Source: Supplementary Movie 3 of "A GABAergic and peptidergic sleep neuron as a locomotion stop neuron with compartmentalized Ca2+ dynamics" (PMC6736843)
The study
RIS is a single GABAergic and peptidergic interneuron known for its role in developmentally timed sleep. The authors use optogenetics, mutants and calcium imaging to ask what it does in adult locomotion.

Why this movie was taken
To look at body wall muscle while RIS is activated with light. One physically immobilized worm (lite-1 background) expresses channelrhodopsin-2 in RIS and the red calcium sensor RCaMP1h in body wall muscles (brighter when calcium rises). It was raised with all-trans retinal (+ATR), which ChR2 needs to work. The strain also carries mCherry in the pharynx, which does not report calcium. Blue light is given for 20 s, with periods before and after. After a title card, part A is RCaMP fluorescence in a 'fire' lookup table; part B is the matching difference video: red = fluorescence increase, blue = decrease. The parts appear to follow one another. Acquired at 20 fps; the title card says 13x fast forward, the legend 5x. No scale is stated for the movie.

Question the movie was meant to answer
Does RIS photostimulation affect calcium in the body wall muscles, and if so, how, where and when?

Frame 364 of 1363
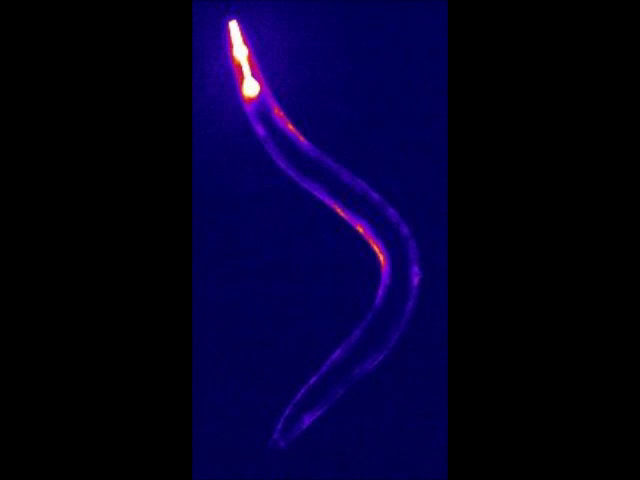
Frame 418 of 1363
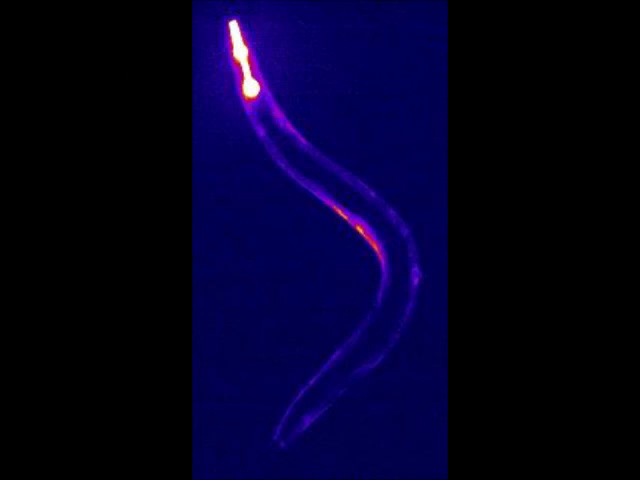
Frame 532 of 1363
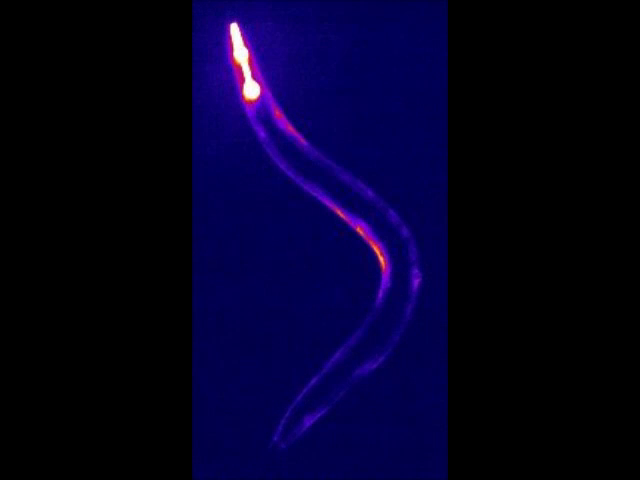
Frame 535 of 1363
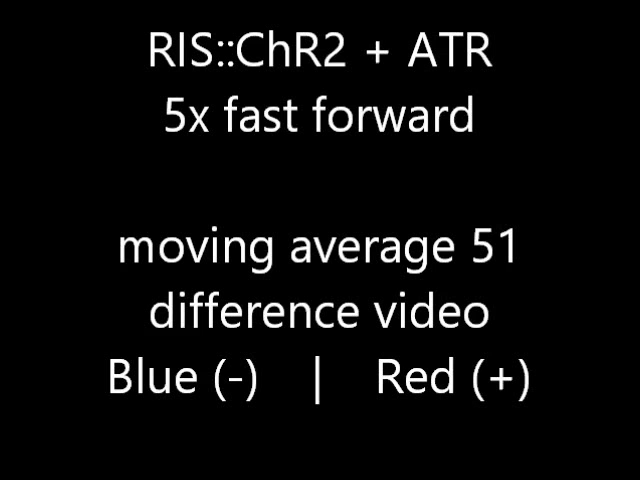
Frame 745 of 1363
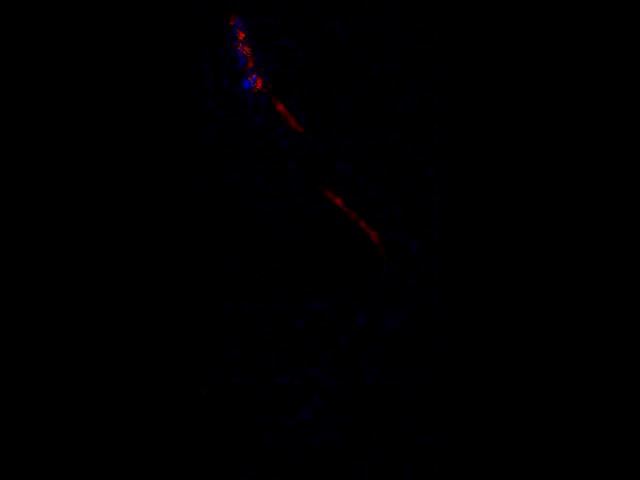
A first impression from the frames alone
The arrested rhythm is held in its active state, not reset to rest. Seen: before the light, midbody RCaMP rises and falls repeatedly. After 20 s of light its headward part is still as bright as before (418), and its large calcium loss comes only after light-off (1168). No neighbouring zone gains during the light (1066, 1090, 1129, 1132). Inference: RIS may stop the switching that ends a contraction phase while tonic excitation continues, so the circuit is paused in mid-cycle. General muscle inhibition predicts that the brightest muscle should empty. The light arrived near the top of a midbody gain, so the holding could depend on phase. The study may already describe loss of movement with retained tone; the phase question is less obvious.

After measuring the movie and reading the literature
Stopped worm muscle stays contracted, not relaxed
In one worm and one light pulse, a mid-body muscle patch that was gaining calcium when the stop neuron RIS was switched on stayed high until shortly after the light ended, a result the paper already plots and describes.

The test that matters cannot be run here. Whether RIS holds muscle at whatever phase it finds needs light at several phases in several worms; this file has one worm, one pulse and one phase.

What is seen is clear. The headward part of the inner midbody muscle, dorsal in the authors' orientation, cycles between about 20 and 65 display units. The light arrived while it was rising. In the first dark frames after 20 s of light it was as bright as before, 58.2 against 54.9, and it fell into a normal trough a few seconds later. It was high for about 29 s in all, counting the lit block; none of the 8 complete high phases in the dark exceeded 7.1 s. The difference video, from the same recording, fluctuates with SD 15.5 before light, 0.8 during and 18.7 after. The lit display is about 2.5 times brighter with little saturation in this zone, so a cycle would have been visible.

This is the paper's own result. Figure 2b,c plots it, apparently from this worm. The text says that calcium levels did not obviously change and that muscle tone is maintained while motor neurons lose their common rhythm. Synaptic currents kept their rate and size, and muscle action potentials were not inhibited in 7 recordings. Tonic drive without switching is the authors' reading and the best one, though its cause in this worm was not tested here. The no-retinal comparison in Fig. 2e is about period, not level.

Pause in mid-cycle is only partly supported. Headward pixels rose 20-34 percent across the light, and the pattern after light resembles the previous midbody peak (0.75) more than the moment of light-on (0.65). Neck and tailward muscle fell, to about 0.70 and 0.63 after correction for the quiet tail. That evidence is weak: both began near the top of their range, and neck values as low recur later without light. Ordinary cycling plus bleaching may explain it.

In Movie 1 one worm held its posture in light, overlap 0.72 against 0.20 in the dark, but only 0.54 at the longest lag. Movie 4 could not decide.

The phase idea is not new in general: a mouse pause-and-play arrest was examined both in mid-step and at the extremes, and worm phase responses to muscle inhibition are mapped. What remains is an untested question about RIS, not a finding.

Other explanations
1. Settling in a pattern set by the held bend, whatever the phase at light-on (about 20%). Seen for it: headward pixels rose and the post-light pattern looks more like the midbody peak than like light-on; the paper says calcium is high in bent regions. Against: the held state also equals the phase that was coming next, so one pulse cannot separate them. Test missing.
2. Blue-light brightening of RCaMP hiding a drop (under 3%). Against: dark frames on both sides; Fig. 2e no-retinal worms keep their period in light; RCaMP reported without photoswitching. The brightening itself is real here, 2.3-2.7x, and its source is not identified.
3. A full cycle missed in light (under 2%). Against: residual SD 0.88; all decoded lit frames are 1.18 s apart, cycles are 8-12 s.
4. Bleaching plus ordinary cycling explains the neck and tailward falls (about 60% for that sub-question). For: both began high, quiet strips lose 6-24%, and similar neck values recur later. Against: after correction they still lose 30-37%.
5. General muscle inhibition of all zones (under 3%). Against: the brightest muscle did not empty.

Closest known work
Nearest: PMC6736843 (opened), the source paper: same worm or example, same hold, same reading. Left as new after it: only the phase question, which this movie cannot answer. PMC10471498 (opened, passages): mouse Chx10-PPN 'pause-and-play' arrest, tested midway and at maximum displacement, 40 trials in 8 mice; same idea of resuming from the paused point, but limb movement and EMG, not worm muscle calcium. PMC8560089 (opened, passages): worm phase responses to 0.1 s muscle inhibition, not RIS. PMC3586699 (opened, passages): RCaMP under blue light, for the artefact rival. PMC4805538 and PMC7617803: search openings only.

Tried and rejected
Saturation or display scaling as the cause of the hold. A hidden cycle under the light. Strict freezing of the whole pattern: not upheld. My own first claim that neck and tailward muscle clearly lose calcium because of RIS: weakened, since both started near the top of their range and comparable neck values recur without light. First tail and outer ROIs (0 and 8 pixels) and the 16-pixel tailward ROI were replaced by larger zones. Movie 4 as a level test: uninformative.

